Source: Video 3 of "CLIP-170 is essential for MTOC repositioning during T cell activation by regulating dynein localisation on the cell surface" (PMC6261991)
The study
The authors use live fluorescence imaging of Jurkat T cells (human T cell line) to examine the microtubule plus-end protein CLIP-170, its phosphorylation and the motor dynein during T cell activation, when the microtubule-organizing centre is repositioned.

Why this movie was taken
To compare dynein and CLIP-170 at the cell surface touching the glass, by simultaneous dual-colour TIRF. Rows: top, wild-type CLIP-170, stimulated; middle, wild-type CLIP-170, unstimulated; bottom, S312A CLIP-170 (cannot be phosphorylated at Ser-312), stimulated. Stimulated cells sit on anti-CD3ε/anti-CD28-coated glass, unstimulated cells on control anti-CD45; cells were incubated on the glass at 37 °C for 20 min for imaging. Columns: dynein light chain (DLC)-mEGFP; CLIP-170-TagRFP-T, which marks growing microtubule ends; merge (DLC green, CLIP-170 red); enlargement of the boxed region. One frame per second, printed clock 0 to 29 s. Scale bars 5 µm (whole cells) and 2 µm (enlargements).

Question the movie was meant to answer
Where are dynein and CLIP-170 at the contact surface, how do they move, and do their distribution, movement or overlap differ among the three conditions?

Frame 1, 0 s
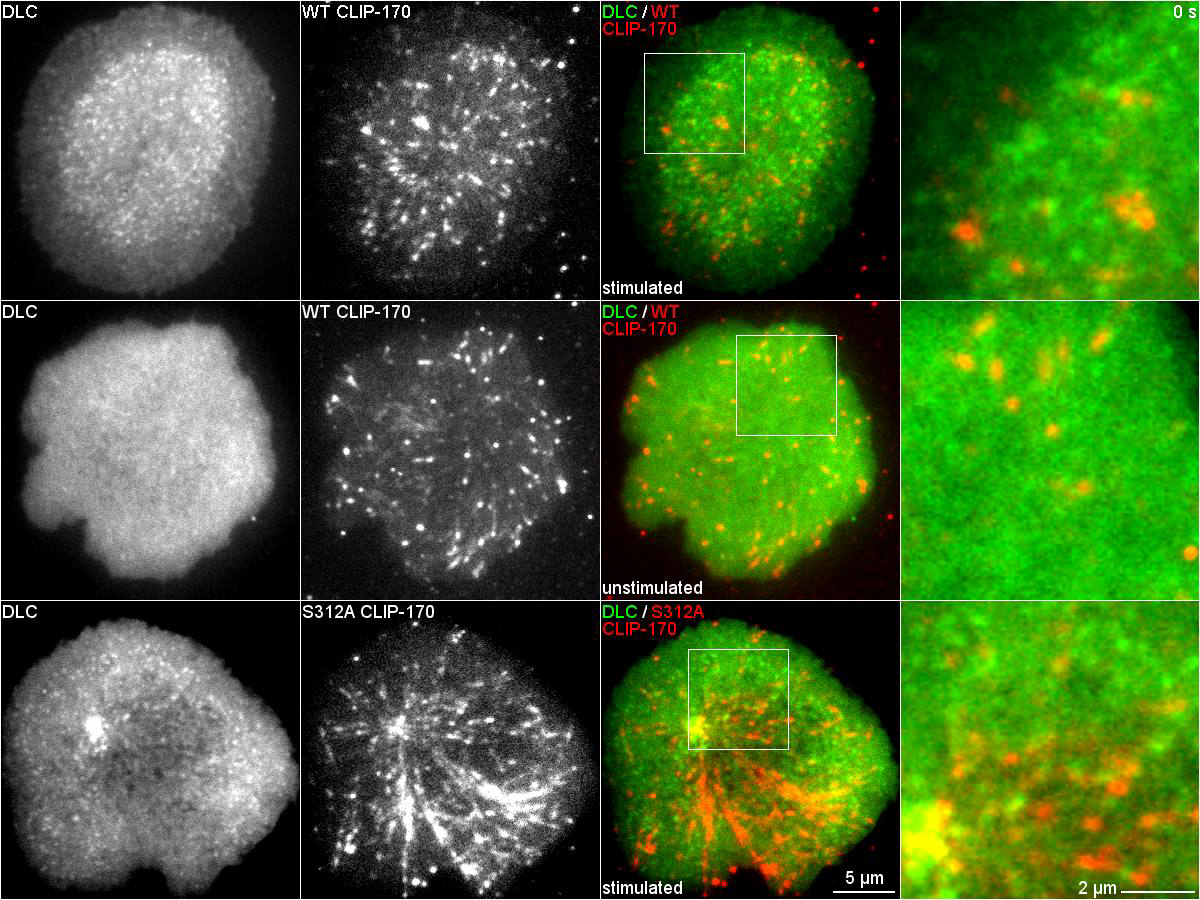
Jurkat T cells spread on antibody-coated glass treat it as a partner cell surface, and TIRF shows only the thin layer of each cell against that contact. In T cells, receptor engagement normally draws the microtubule-organizing centre (MTOC) toward the contact, with cortical dynein thought to pull on microtubules. CLIP-170 rides growing plus ends and, in other work, binds dynactin, dynein's partner; phosphorylation near Ser-312 favours a folded form that binds microtubules weakly. The movie asks whether stimulation and this phosphorylation site affect where the two proteins sit and move.

Twenty minutes after plating, the stimulated wild-type cell has gathered DLC into many small puncta across the interior of the contact, leaving a smoother rim, while CLIP-170 marks short comets among them. The unstimulated cell has also spread, but its DLC is almost uniform, although its plus ends still carry CLIP-170, so plus-end labelling does not require CD3/CD28 stimulation. In the S312A cell, CLIP-170 coats long microtubule stretches radiating from a focus rich in DLC, probably the MTOC close to the glass. DLC puncta lie mostly away from a dimmer central area. Whether DLC travels with the plus ends cannot be judged from one frame, and overlap in so crowded a layer may be coincidental.

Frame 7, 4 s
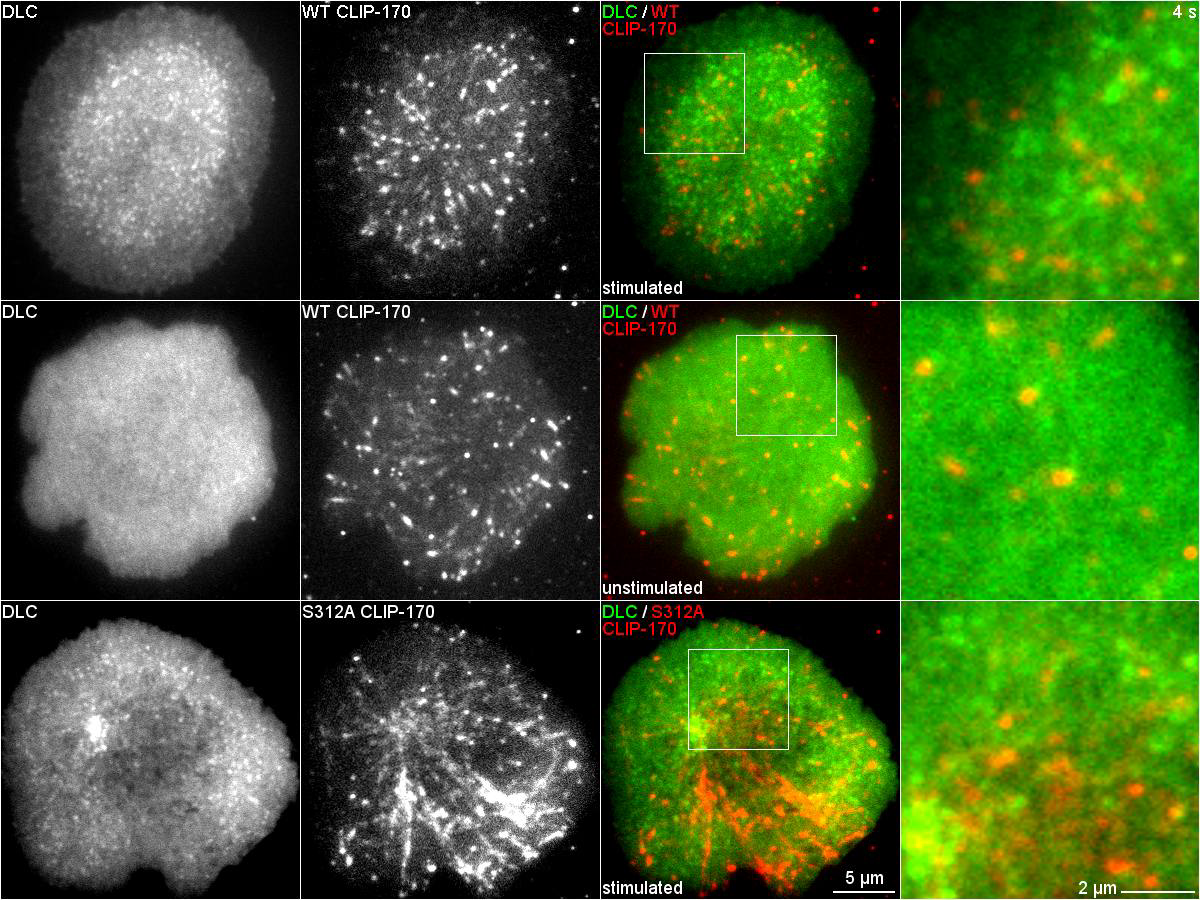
Microtubule growth is remodelling the CLIP-170 pattern within seconds, while the larger-scale dynein distribution holds. In both wild-type cells, most comets have changed position or vanished by 4 s and others have appeared. This fits CLIP-170 binding fresh plus ends and leaving as the lattice behind them ages, though ends moving out of the thin TIRF layer would also vanish. In the stimulated cell, comets now look more radially arranged around the middle of the contact, and its two large CLIP-170 clusters have broken up, so they were probably several ends crossing. Some unstimulated ends barely advance from 2 to 4 s, possibly pausing.

DLC keeps its punctate interior in the stimulated cell and stays uniform without stimulation, with no DLC spots obviously following comets. Most dynein here therefore does not seem to be plus-end cargo. In the S312A cell, long coated tracks persist as their details shift. The DLC-rich focus stays put while its CLIP-170 signal fades, perhaps because labelled ends have grown away from the presumed MTOC.

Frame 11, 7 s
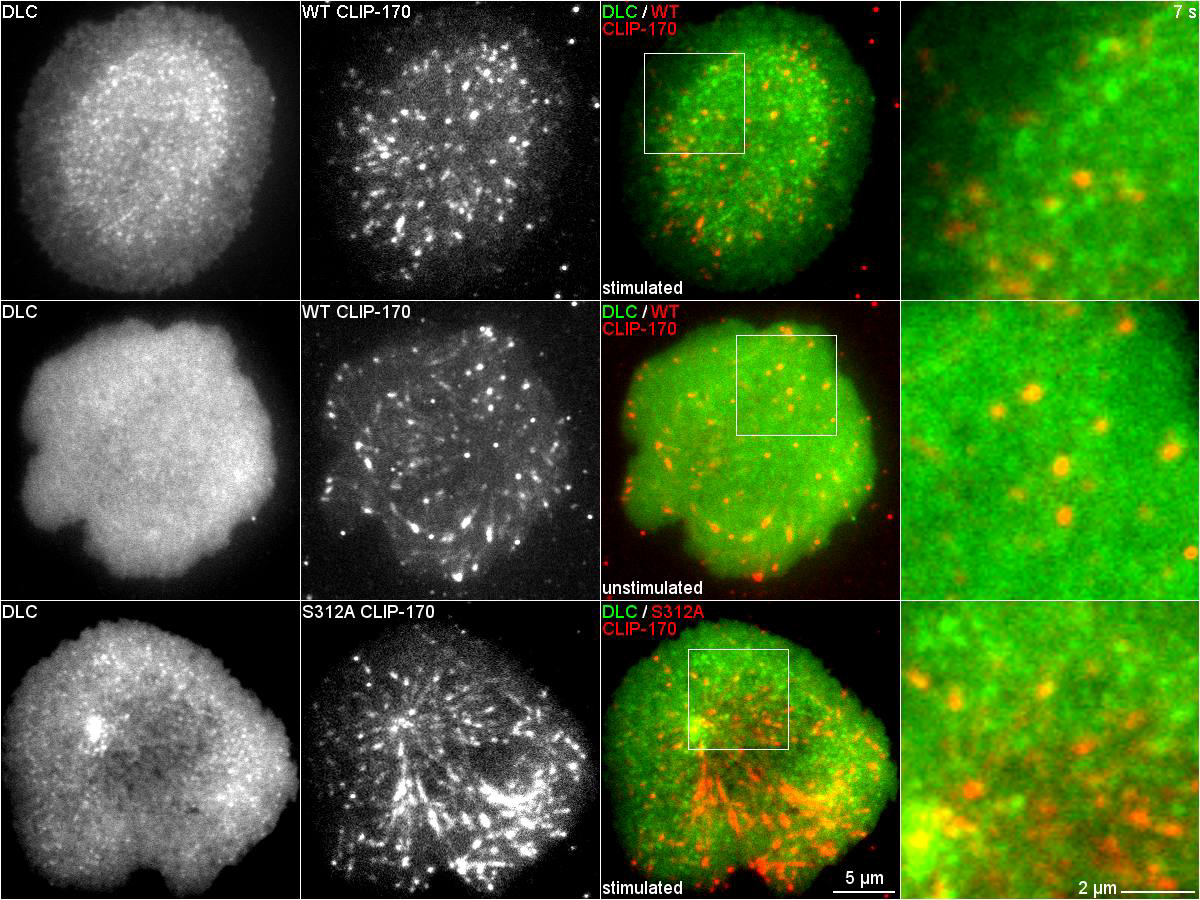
Microtubule ends keep turning over in all three cells, while the dynein pattern holds: DLC is still punctate inside a smoother rim in the stimulated wild-type cell and near-uniform without stimulation. Ends do not all behave alike. In the unstimulated enlargement, one CLIP-170 spot about 5 µm inside the cell edge shifts only about 0.3 µm from 4 to 7 s, changing from elongated to compact, as others appear around it. This is probably a stalled or slowly growing end, perhaps meeting the cortex, and most of its movement comes in the last second or two, as if growth were picking up. Its overlap with DLC proves no binding, because DLC is everywhere there.

The S312A cell changes most: many of its long coated stretches have resolved into shorter, separate segments radiating from the DLC-rich focus. Some of the earlier "tracks" were therefore probably crowded comets on bundled microtubules rather than continuous lattice coating. CLIP-170 at this focus regains only a little of what it lost by 4 s and stays well below its starting level, perhaps because fewer labelled ends are leaving the presumed MTOC at this moment.

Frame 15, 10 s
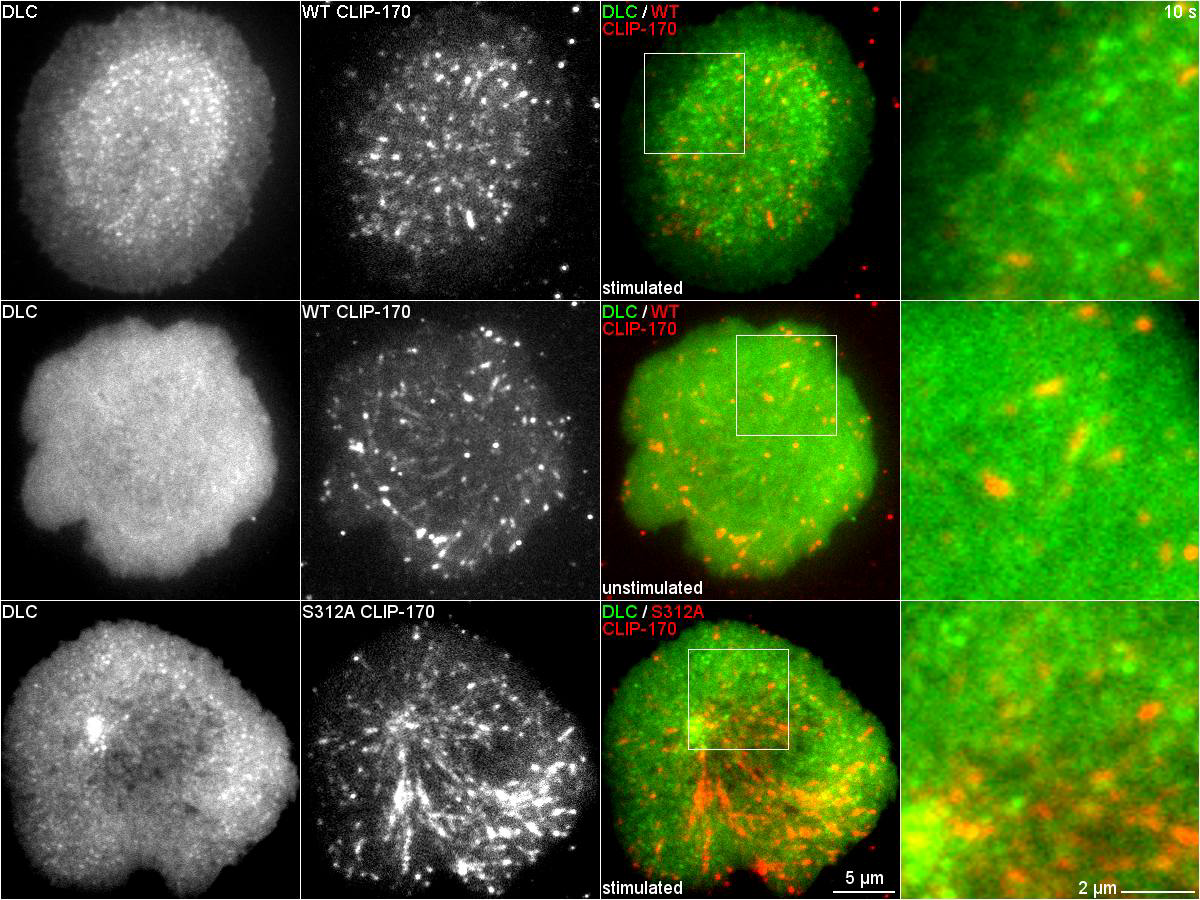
Individual microtubule ends can now be followed, and a stalled end turns out to be able to restart. In the unstimulated enlargement, the CLIP-170 spot that had barely moved until 6 s becomes a comet advancing steadily toward the cell edge at about 0.3 µm/s, leaving a faint tail. A neighbour advances at about 0.2 µm/s and stretches along its path. This fits CLIP-170 binding the newest lattice and detaching behind it. Other spots fade or brighten within a second, so ends either switch state or leave and enter the TIRF layer. One spot, about 3 µm inside the edge, never moves and keeps its brightness, so it is more likely material stuck to the glass, as seen outside the cell, than a paused end.

DLC forms no visible matching comets, which weakens the idea of bulk dynein riding these ends, although a small bound fraction would be lost in the uniform signal. Stimulated wild-type DLC stays punctate while CLIP-170 spots turn over among the puncta.

In the S312A cell, ends keep reusing the same routes from the DLC-rich focus, and some tracks again look continuous, so partial lattice coating remains possible alongside crowded comets.

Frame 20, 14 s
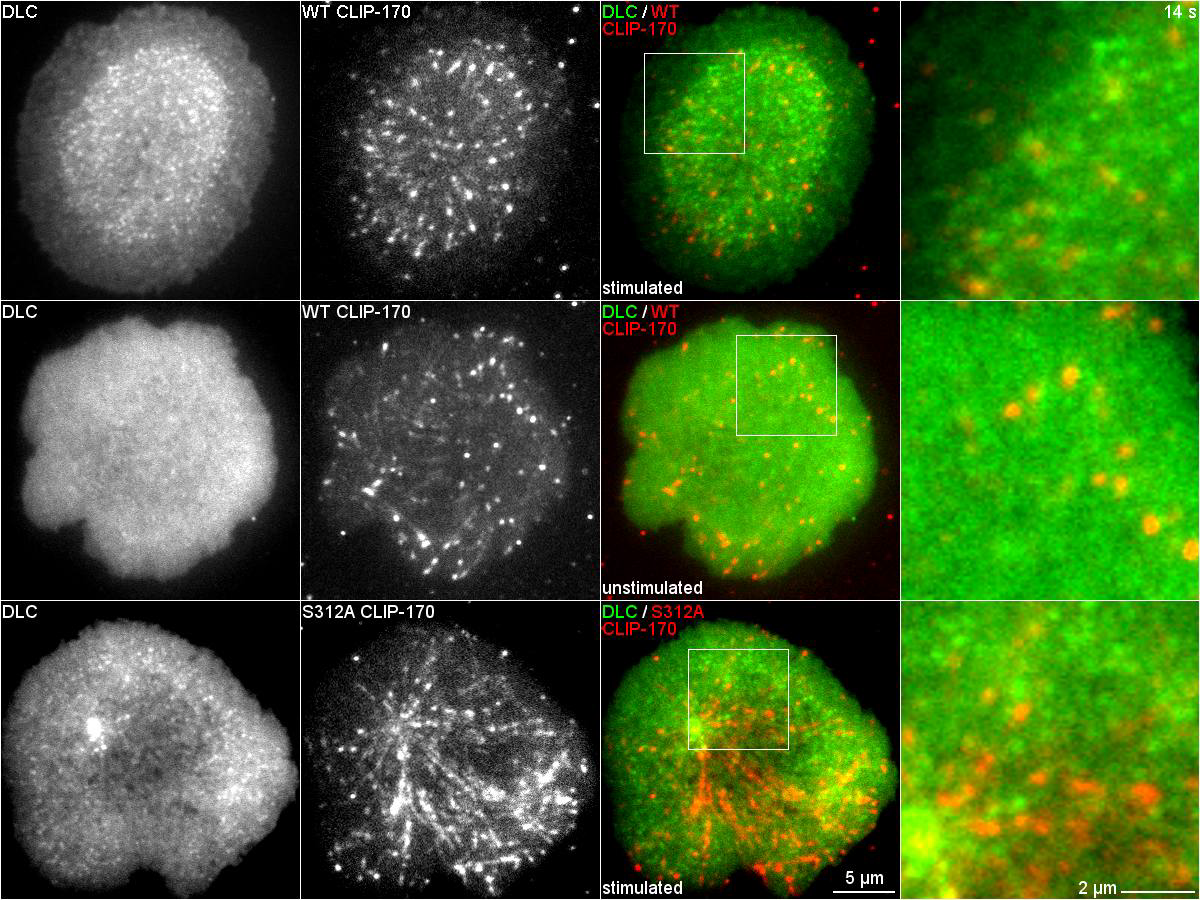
Plus ends of one cell run and stall side by side. In the unstimulated enlargement, one comet speeds up from about 0.3 to about 0.6 µm/s between 10 and 14 s, then dims, as expected if its end slows or leaves the TIRF layer. About 4 µm inside the cell edge, compact CLIP-170 spots are bright by 12 s and hardly move through 14 s. One of them sits at a place where CLIP-170 has already come and gone since 4 s, so several ends may stall at the same site, or one end may tip in and out of view. Because CLIP-170 normally leaves lattice that has stopped growing, these may be very slow ends, ends just paused, or microtubules angled down toward the glass. No DLC spot visibly gathers at them.

In the stimulated wild-type cell, comets form a clearer radial pattern, consistent with microtubules fanning out from a central region. Most lie within the DLC-punctate interior, with few in the dimmer, smoother rim, so both proteins share a zone, but the puncta do not form visible matching comets.

S312A CLIP-170 again marks long, beaded routes from the steady DLC-rich focus. Many cross the DLC-poor central area, so extensive CLIP-170 on microtubules does not visibly bring DLC along there.

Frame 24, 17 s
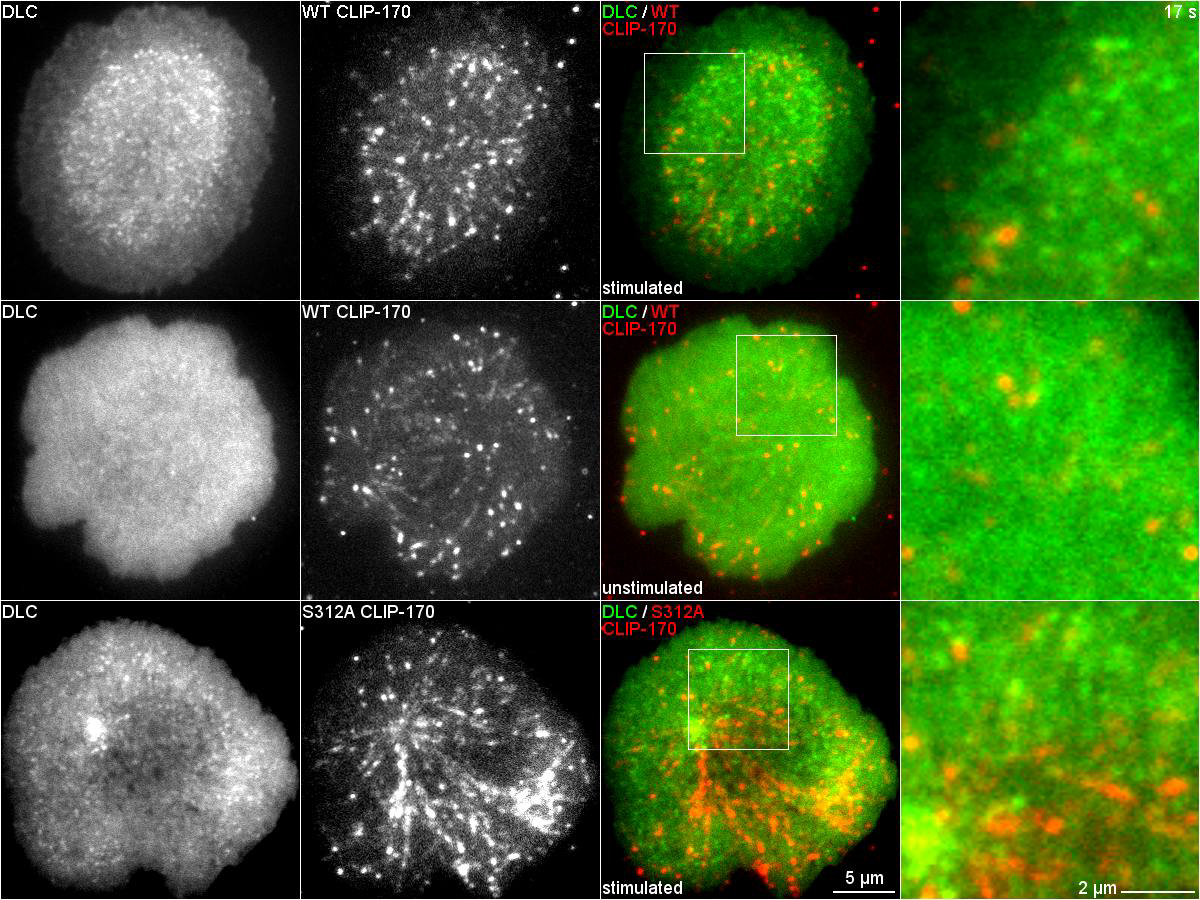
Microtubule ends in the unstimulated cell do not stay stalled for long. The compact CLIP-170 spots seen about 4 µm from the edge at 14 s fade over 1-2 s without much further advance, but at one of these sites CLIP-170 is back by 17 s. Brief pauses followed by CLIP-170 loss, as when growth stops, would explain the fading, and a second end or resumed growth the return, though ends tilting in and out of the TIRF layer would look the same. In Jurkat cells the kinesin KIF21B can pause plus ends, which then shrink or restart (PMC7817182). At a similar distance from the edge, two spots present since 14 s are joined by a third at 16 s and form a tight bright group by 17 s, probably neighbouring ends converging. Only the spot that never moves persists throughout, which makes stuck material more likely there.

In the S312A cell, CLIP-170 thickens into a dense mesh in the flank opposite the DLC-rich focus, probably as microtubules crowd and bend there. DLC was already high in that flank and does not rise, so their stronger overlap need not mean recruitment.

Stimulated wild-type comets keep a similar average length as they turn over. Several lie at the border of the DLC-punctate zone and few lie beyond it, while the puncta keep their overall pattern.

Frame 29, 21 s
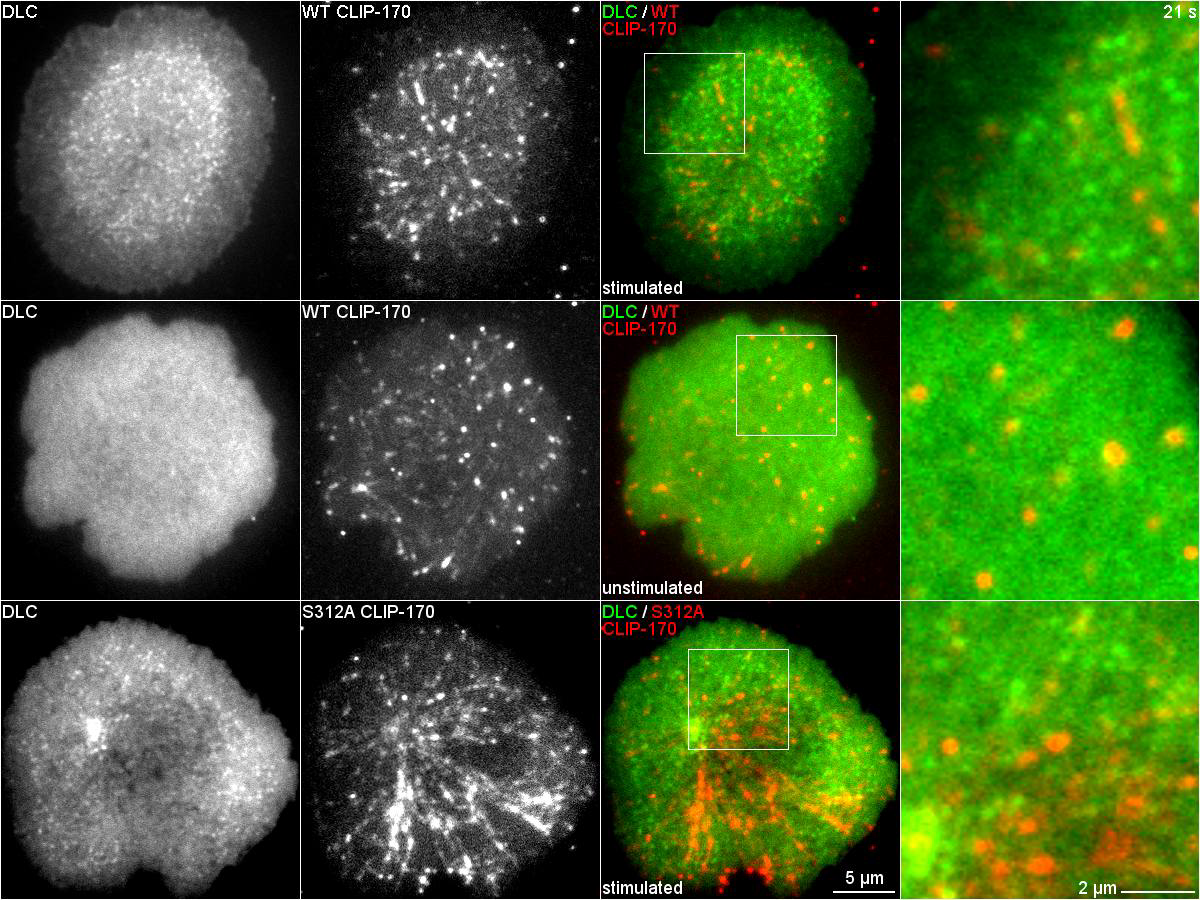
Growth and stalling alternate on a single unstimulated microtubule. Close to where an end had stalled at 14 s, one end advances toward the edge at about 0.3-0.4 µm/s from 18 to 20 s, drawing out into a comet, then almost stops and contracts into a bright, compact spot by 21 s, still about 3.5 µm from the cell edge. Its neighbour nearer the edge creeps at about 0.15 µm/s. Local obstacles, pausing factors or ends tipping toward the glass could each slow them. DLC does not visibly gather at either.

In the stimulated wild-type cell, CLIP-170 lines a straight stretch of about 1.6 µm by 21 s. An outward-moving comet already filled the inner part of this line a second earlier, and a second spot now lights up about 1 µm ahead of it. That is too fast for one growing end, so a second end, or another part of the microtubule, probably entered the TIRF layer on the same route.

In the S312A cell, the dense flank mesh loosens into separate bundles while a bundle running from the DLC-rich focus thickens. DLC in that flank shows no matching loss, which further suggests their overlap there was shared space rather than recruitment.

